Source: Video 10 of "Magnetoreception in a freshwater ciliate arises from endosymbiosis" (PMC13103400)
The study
The authors collect single-celled, ciliated protists that respond to magnets from oxygen-poor river and lake sediments, mainly in France. They use microscopy and sequencing to ask what the protists contain and what their response to magnetic fields depends on.

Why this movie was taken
An earlier study described similar protists from rivers in Rio de Janeiro state, Brazil. The authors went back to those rivers (Ururaí and Ubatiba) to compare the protists with the French ones. This is light microscopy of a fresh, mixed, living sample, with no genotype, stain or fluorescent marker; colours are those of the transmitted-light image. It is a single panel. The slanted boundary appears to be the edge of a drop. In similar movies from this paper a magnet is placed near the drop edge, but the magnet setup, the exact river and the frame interval are not stated for this one. The file repeats frames (about 362 distinct of 1085). Scale bar 10 µm.

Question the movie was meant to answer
How do the microorganisms in this sample move and distribute, and what can be seen inside any protist present?

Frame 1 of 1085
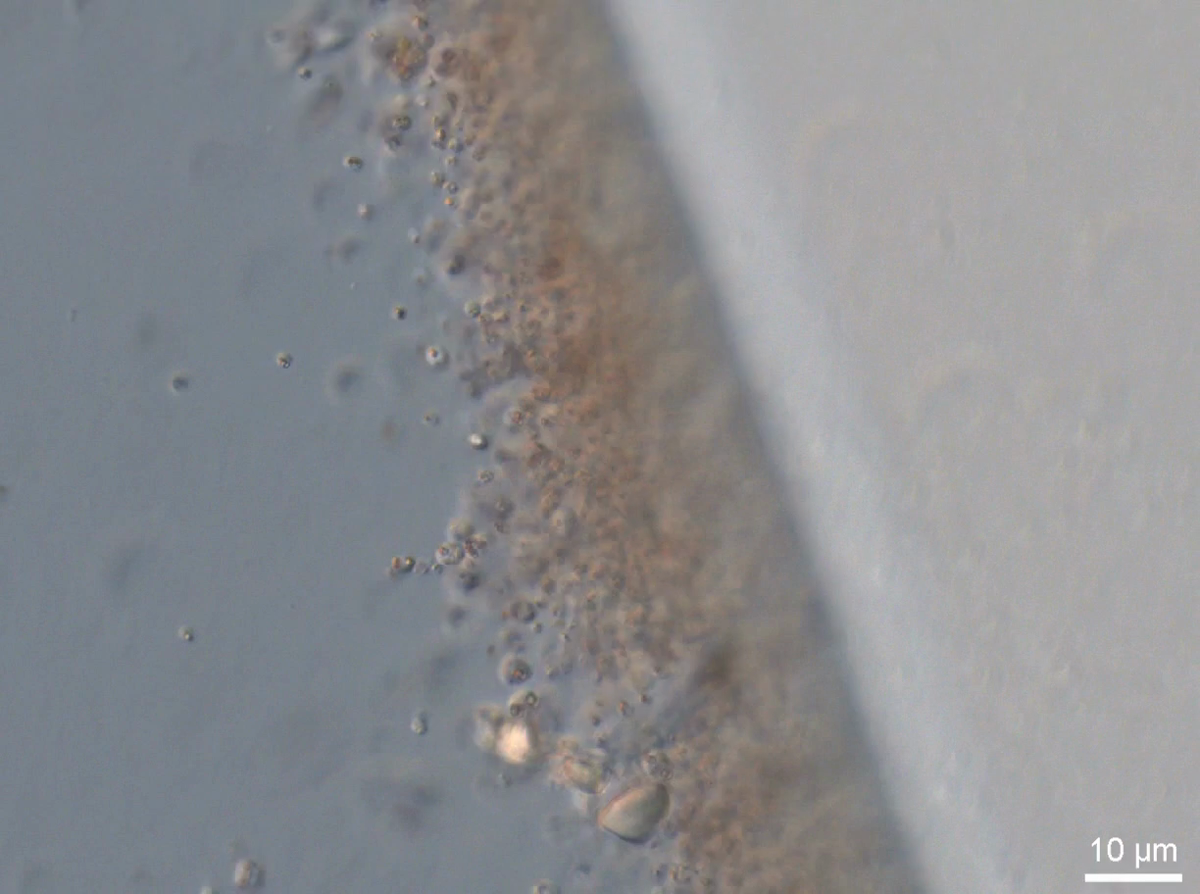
The system is a drop of river-sediment water in which magnetotactic bacteria probably share the space with other microbes and, perhaps, magnetically responsive ciliates. Magnetotactic bacteria build magnetosomes, membrane-bound magnetic crystals usually arranged in chains. The chain acts as a compass needle that passively turns the cell, while flagella supply the thrust; oxygen sensing normally helps steer the cell toward low-oxygen layers. In a drop beside a magnet, such cells swim along the field lines until the air–water boundary stops them. A protist could owe its magnetic response to crystals it carries, to magnetic bacteria it has eaten, or to bacterial partners, so the movie tests who moves, where they gather, and what lies inside any protist.

Accumulation is already well advanced: small round bodies, mostly about 1–3 µm across, form a dense, brownish band tens of micrometres wide inside the drop margin, thinning to scattered individuals in the open water. Many contain refractile granules, possibly sulfur or polyphosphate stores; magnetosomes are too small to resolve here. Magnetotaxis would explain this crowding, but oxygen seeking or evaporative flow could contribute, and a still frame shows no swimming. Larger refractile bodies, about 4–7 µm, look more like mineral grains or cysts, and I cannot identify a ciliate yet.

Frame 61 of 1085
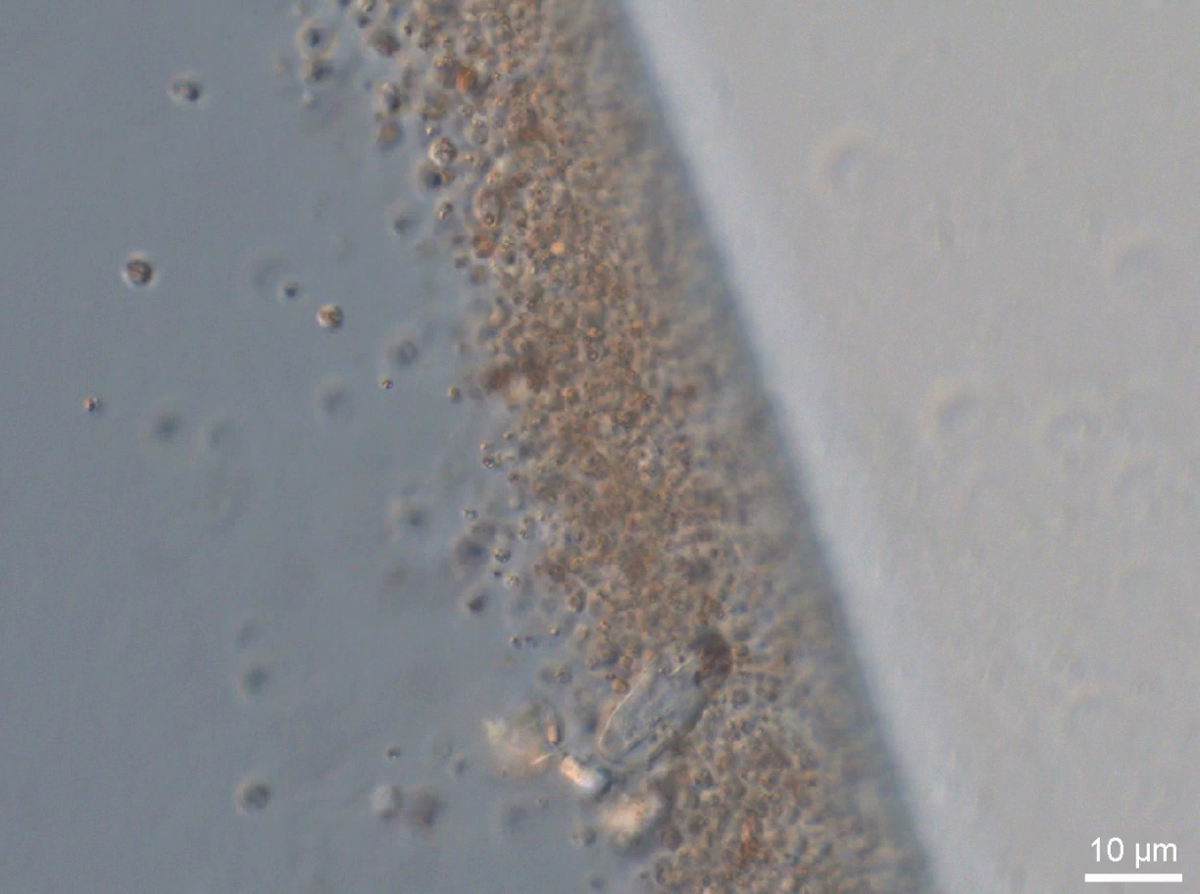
A probable protist has been sitting inside the bacterial band all along: as the focus shifts, the blurred dark patch noted by no one in the first frame resolves into the end of a translucent oval cell, roughly 18 µm long and 8 µm wide, beside the mineral grains. The cell holds its place and keeps its dark, brownish end toward the drop margin. That would suit a magnetically held or edge-seeking swimmer, but being wedged among grains and bacteria would look the same. The dark mass could be ingested magnetic bacteria, magnetosome crystals or other food residue; cilia and crystals are not resolved.

The same refocusing shows that the brown haze is packed individual round cells reaching close to the margin, so the band has not clearly grown. In the open water and along the band's inner fringe, cells change position from view to view while the larger grains stay put. This suggests independent swimming, although some cells simply enter or leave focus, and no consistent direction emerges.

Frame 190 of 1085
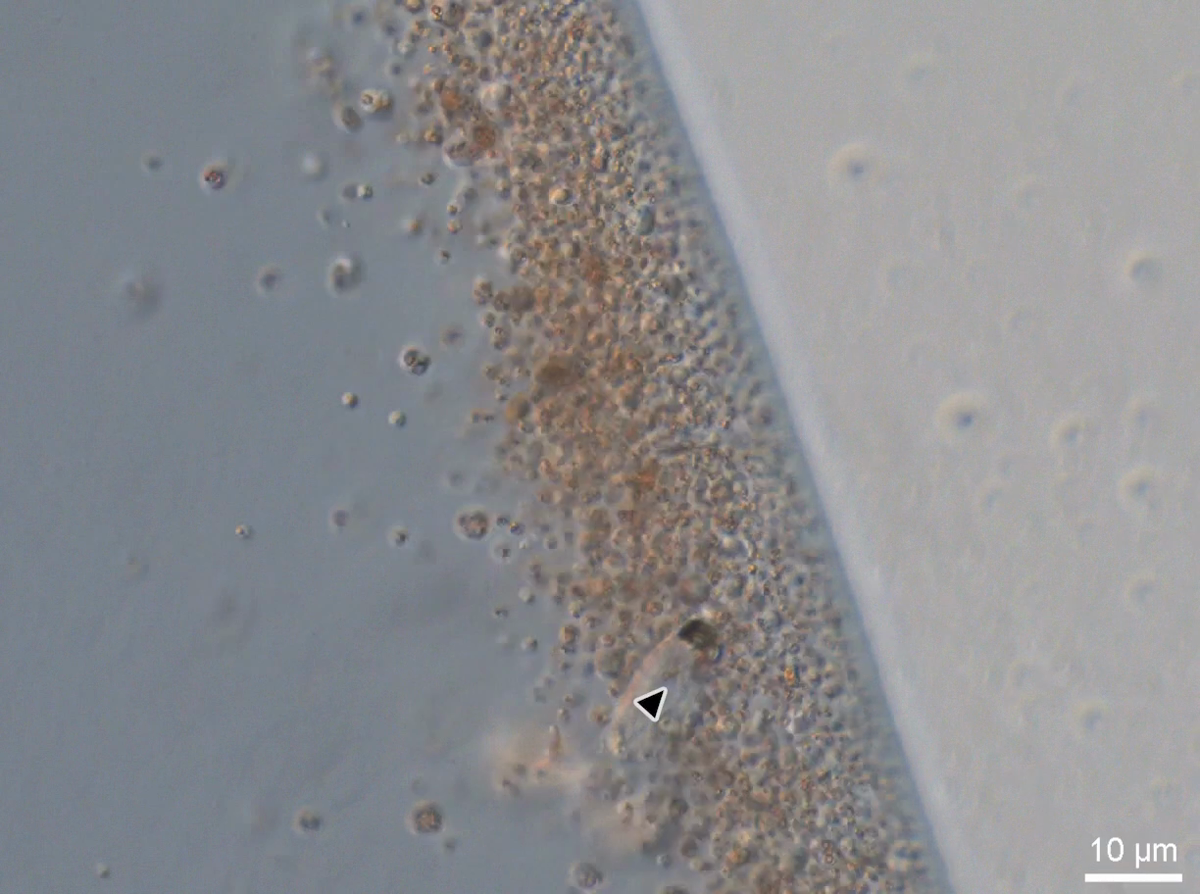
The protist pivots inside the bacterial band without swimming away, and the authors' arrowhead now singles it out, which strengthens my identification. Early in the interval its dark end slides about 2–2.5 µm along the margin while the pale end stays put. This turns the long axis by roughly 10°, to about 35–40° from perpendicular to the drop margin, a heading it then holds. Its own ciliary activity or pushing by bacteria could do this. Focusing through the cell shows that the brownish end I described earlier is a compact, nearly black mass about 4 µm across, set at one pole of an otherwise pale body. Its darkness and sharp edge suggest dense, light-absorbing contents, perhaps magnetic crystals from digested bacteria packed into a vacuole. A swallowed mineral particle or other food residue would look similar, and an oblique heading does not prove magnetic alignment.

The bacterial band keeps its width, so arrivals are not measurably enlarging it. Probably the drop thins toward its margin, leaving fewer stacked cells there, which would explain their paler look. Most open-water cells change position between views, whereas one granule-filled body near the protist stays put, so not every cell here is swimming.

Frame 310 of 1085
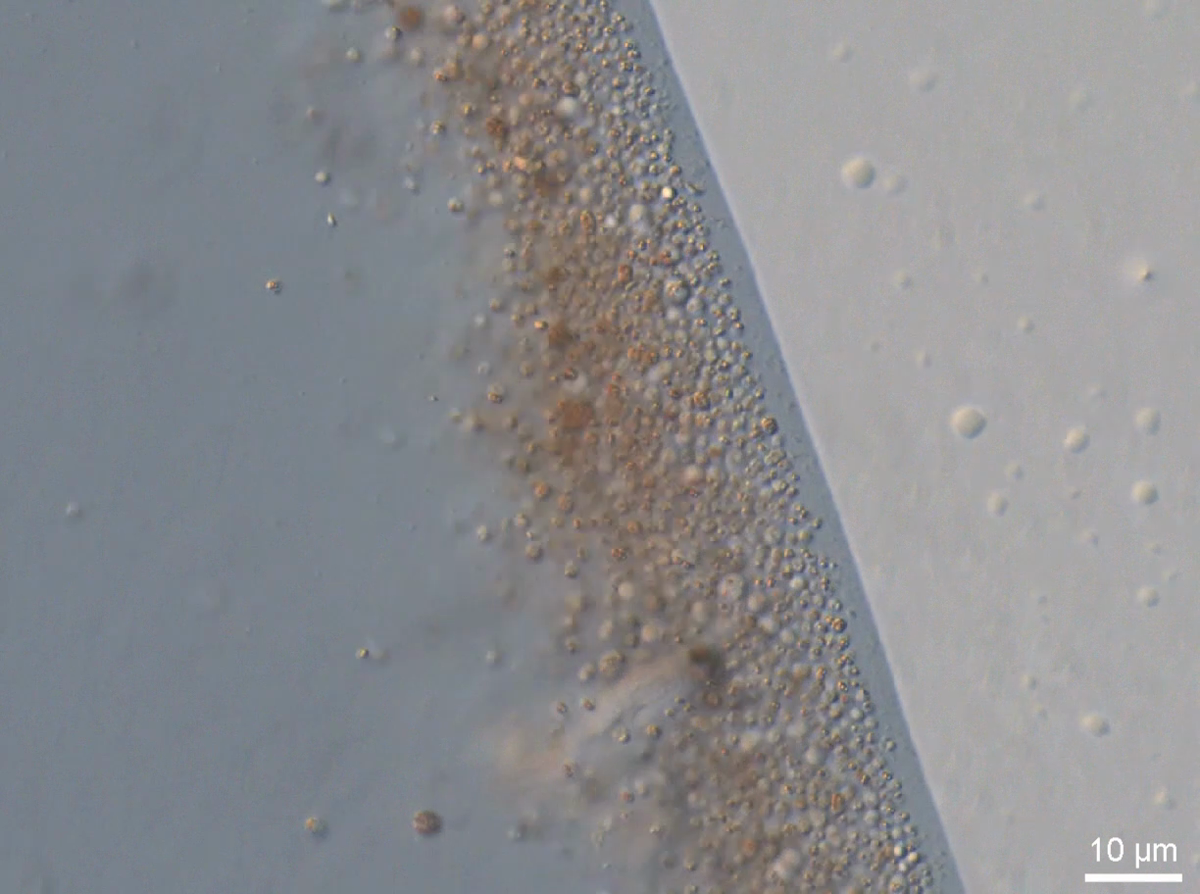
The protist swings slowly around its dark pole: that pole stays within about 1.5 µm of its place in the bacterial band while the pale opposite end shifts, tilting the long axis by roughly 20° toward square with the margin, mostly in the second half of the interval. At its sharpest, the body looks gently curved, with faint lengthwise lines that could be folds or ciliary rows; cilia themselves remain unresolved. A magnet pulling on a dense magnetic mass could pin one end and leave the rest free, but packed bacteria or adhesion would do the same. The swing could be the cell's own movement, jostling by swimmers or weak flow, and blur at the end makes its full size uncertain.

Refocusing finally shows the outermost bacteria as separate round cells, many with bright granules, lying in a sparse layer just short of the margin. This supports a drop that thins there, probably too shallow at its very edge to admit them. Fewer open-water cells are sharp, but the focal plane has shifted, so this does not show that they joined the band.

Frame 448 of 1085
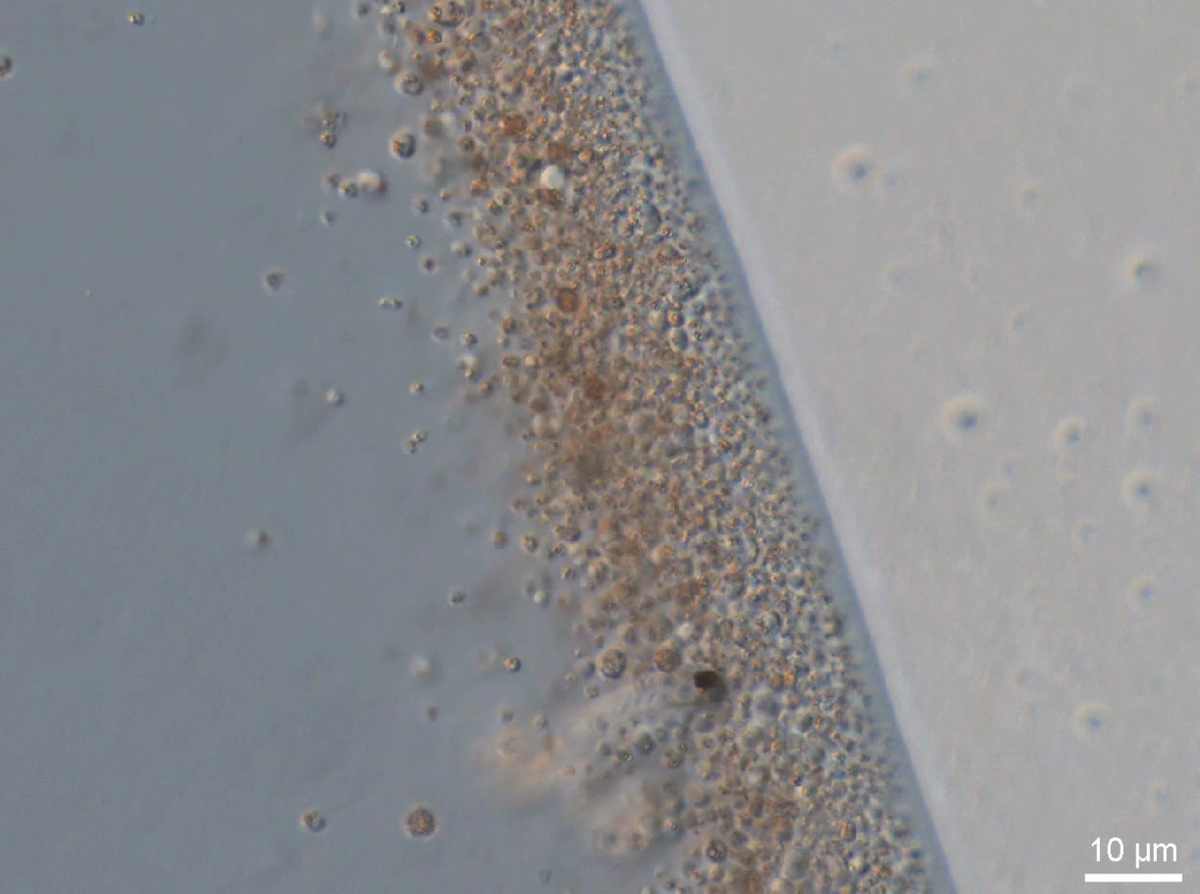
The protist still isn't swimming away, but it rocks through about 20° and back, and its dark pole looks less firmly held than I said. Around the middle of the interval the blurred body lies about square to the margin, perhaps slightly past it; by the end it has tilted most of the way back. Meanwhile the pole moves up to about 4 µm along the margin relative to stationary bacteria beside it, then returns about half that distance. The dark mass looks elongated mid-interval, with bright refractile pieces beside it, before becoming compact again, so the cell may also be rolling slightly. Slow bending of the body or pushing by bacteria could do this too, and refocusing blurs both angle and shape. A magnetic pull toward the margin remains possible, but nothing here separates it from simple trapping.

In the sharpest view the mass is a discrete, nearly opaque body that keeps its place at that pole, so it seems carried by the protist. That fits a packed vacuole or a crystal cluster, while a swallowed grain is not excluded.

Bacteria along the inner fringe now resolve singly, many granule-filled, mainly because focus changed. Individuals in open water turn over, yet two granular bodies there stay put, so swimming and settled cells probably coexist.

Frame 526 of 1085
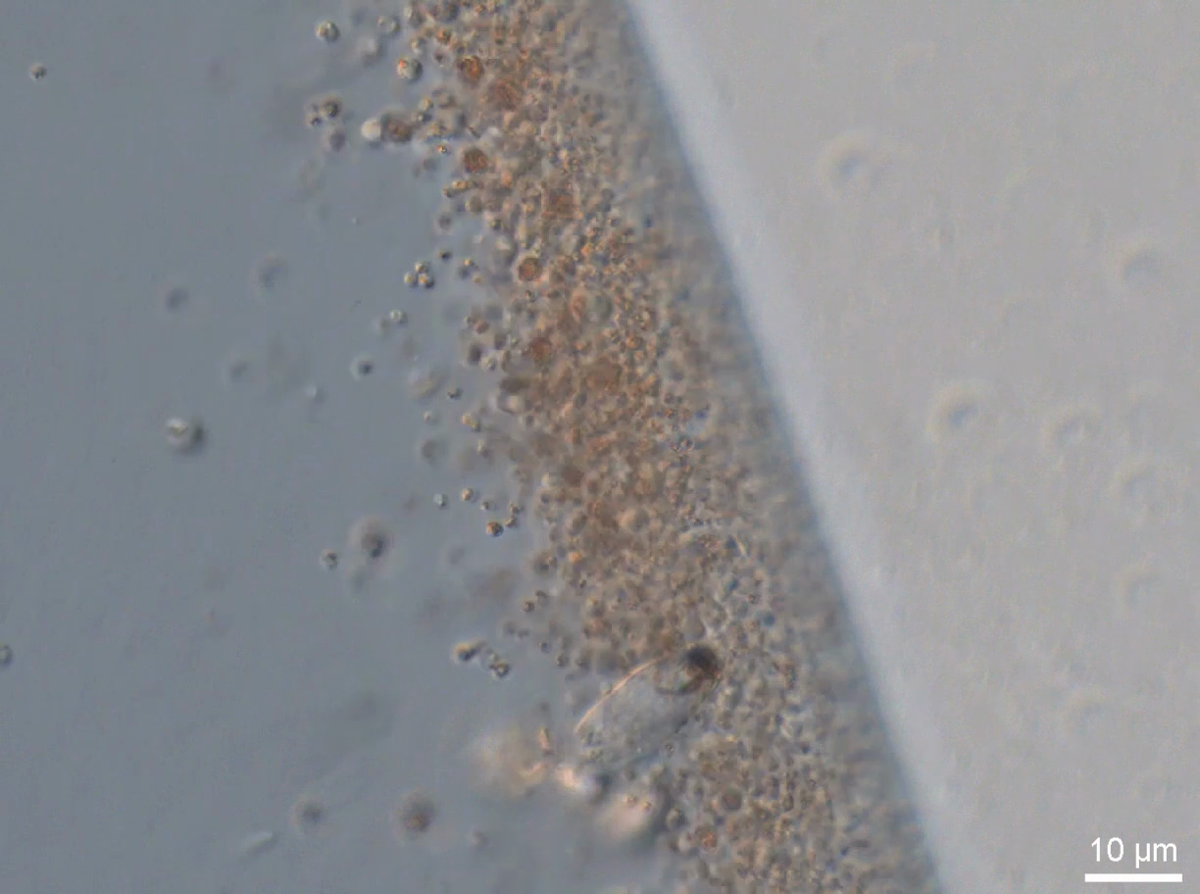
The protist stays parked in the bacterial band, but its internal layout is now clearer: a smooth oval cell about 17 µm long, with a clear-edged compartment about 4–5 µm across next to the dark polar mass, bounded by a thin dark curved line. The line and compartment keep their place beside the mass as focus moves, so they probably belong to the cell. This could be a vacuole or the nucleus; digestion of magnetic prey remains a guess. The mass has kept its end of the cell throughout, shifting only a micrometre or two, and the pale interior looks finely granular, with no resolved cilia.

The protist and neighbouring grains sharpen as the outermost bacteria blur, so they lie at different depths. That fits bacteria in a thin wedge of water at the margin, with the protist where the drop is deeper; their blurring is not dispersal.

Larger brownish round cells, about 2–3 µm, appear in different places among the smaller ones, suggesting that the band is still stirred by swimming, although refocusing confounds this. Open-water cells turn over without a consistent heading, and a few granular bodies remain settled.

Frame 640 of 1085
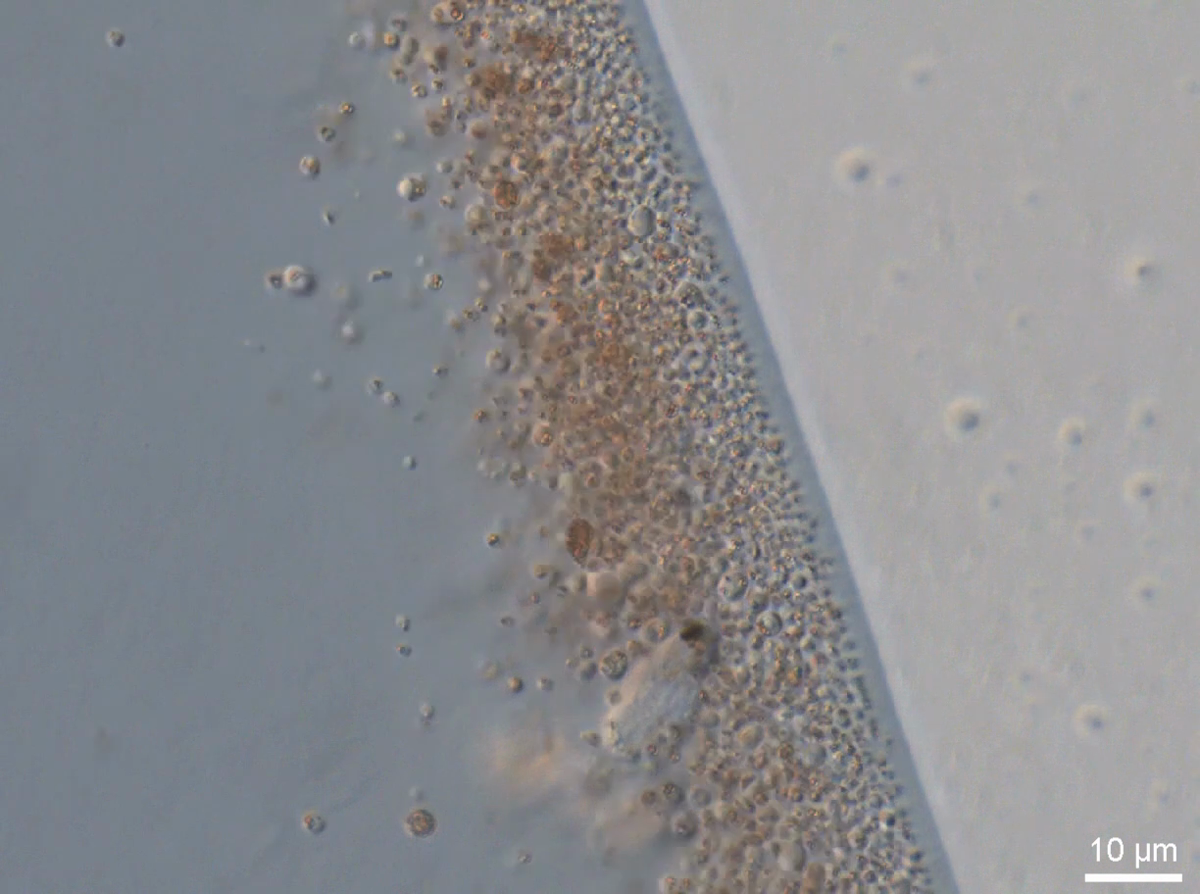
The protist pivots without leaving the bacterial band. Its long axis turns steadily by roughly 20°, and the dark pole itself drifts about 3 µm along the margin, while the neighbouring grains stay put. This turns the cell away from facing the margin squarely, so a rigid magnetic hold perpendicular to the edge looks less likely. The field direction is unknown, though, and ciliary beating, crowding bacteria or weak flow could all turn the cell. The dark mass remains at its pole throughout. It looks smaller at the end, and the round compartment beside it fades, probably through refocusing or rolling rather than digestion or expulsion.

As focus reaches the outermost bacteria, they form a nearly single layer of tightly packed round cells. The smallest, near 1 µm, lie closest to the margin, with larger ones farther in. Such sorting supports a wedge of thinning water that excludes bigger cells and stacks the others deeper inside the drop. The band has not visibly widened, and open-water cells still show no common heading.

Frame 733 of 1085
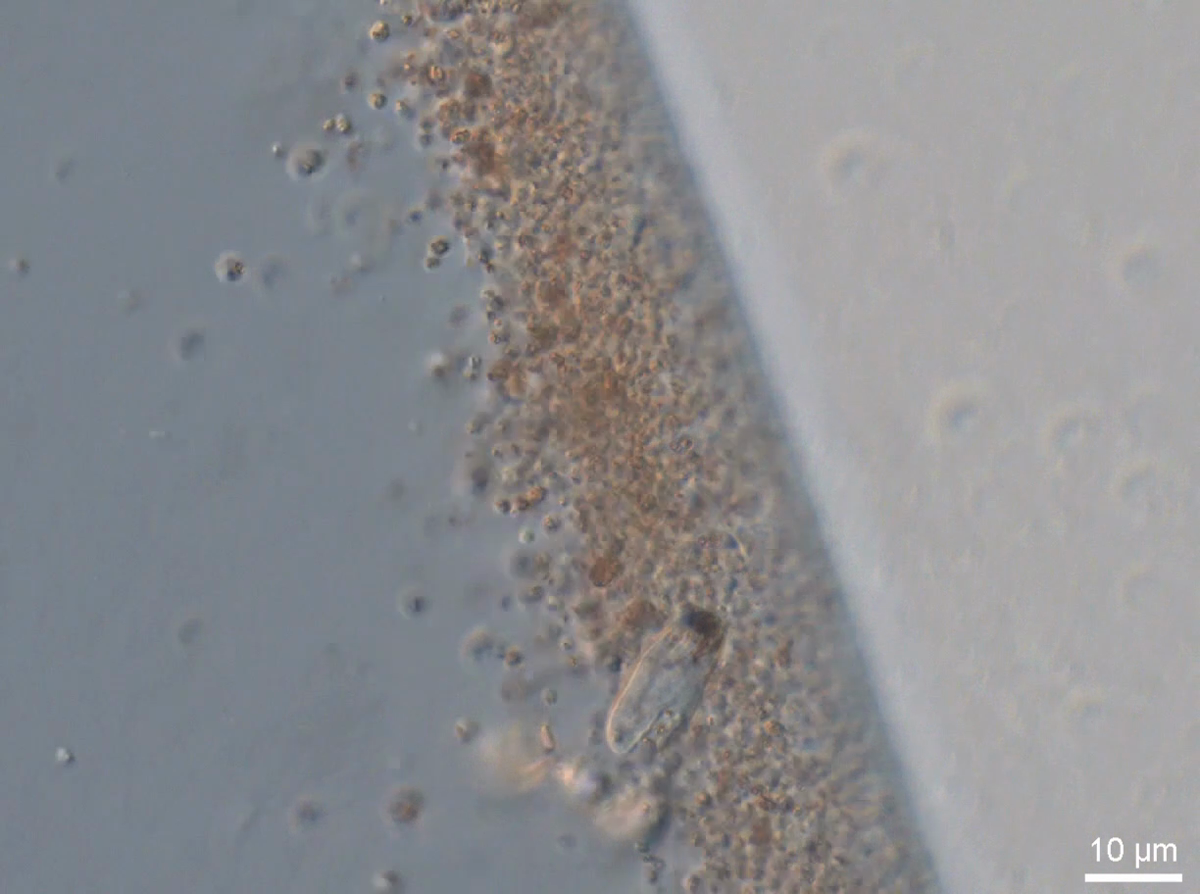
The protist has stopped pivoting: its long axis changes by only a few degrees, and its dark pole stays within about 2 µm of its former place among the bacteria. Earlier rocking was therefore intermittent, as expected if crowding bacteria or brief bursts of its own activity push it, and a steady magnetic pull would not have to keep turning it either. With focus now in its plane, the cell shows a crisp, smooth, elongated outline about 16 µm long and a pale interior. It could be a quiet, trapped cell, or a damaged one, since no ciliary beating is resolved.

The dark mass looks broad again, so its shrinkage in my last note was a focus effect, not loss of material. It remains the cell's only strongly absorbing content, but its identity is still unproven.

The bacterial band keeps its width. Large brown granular bodies within it change position, suggesting continued stirring, whereas two granular bodies in open water stay put, probably settled.

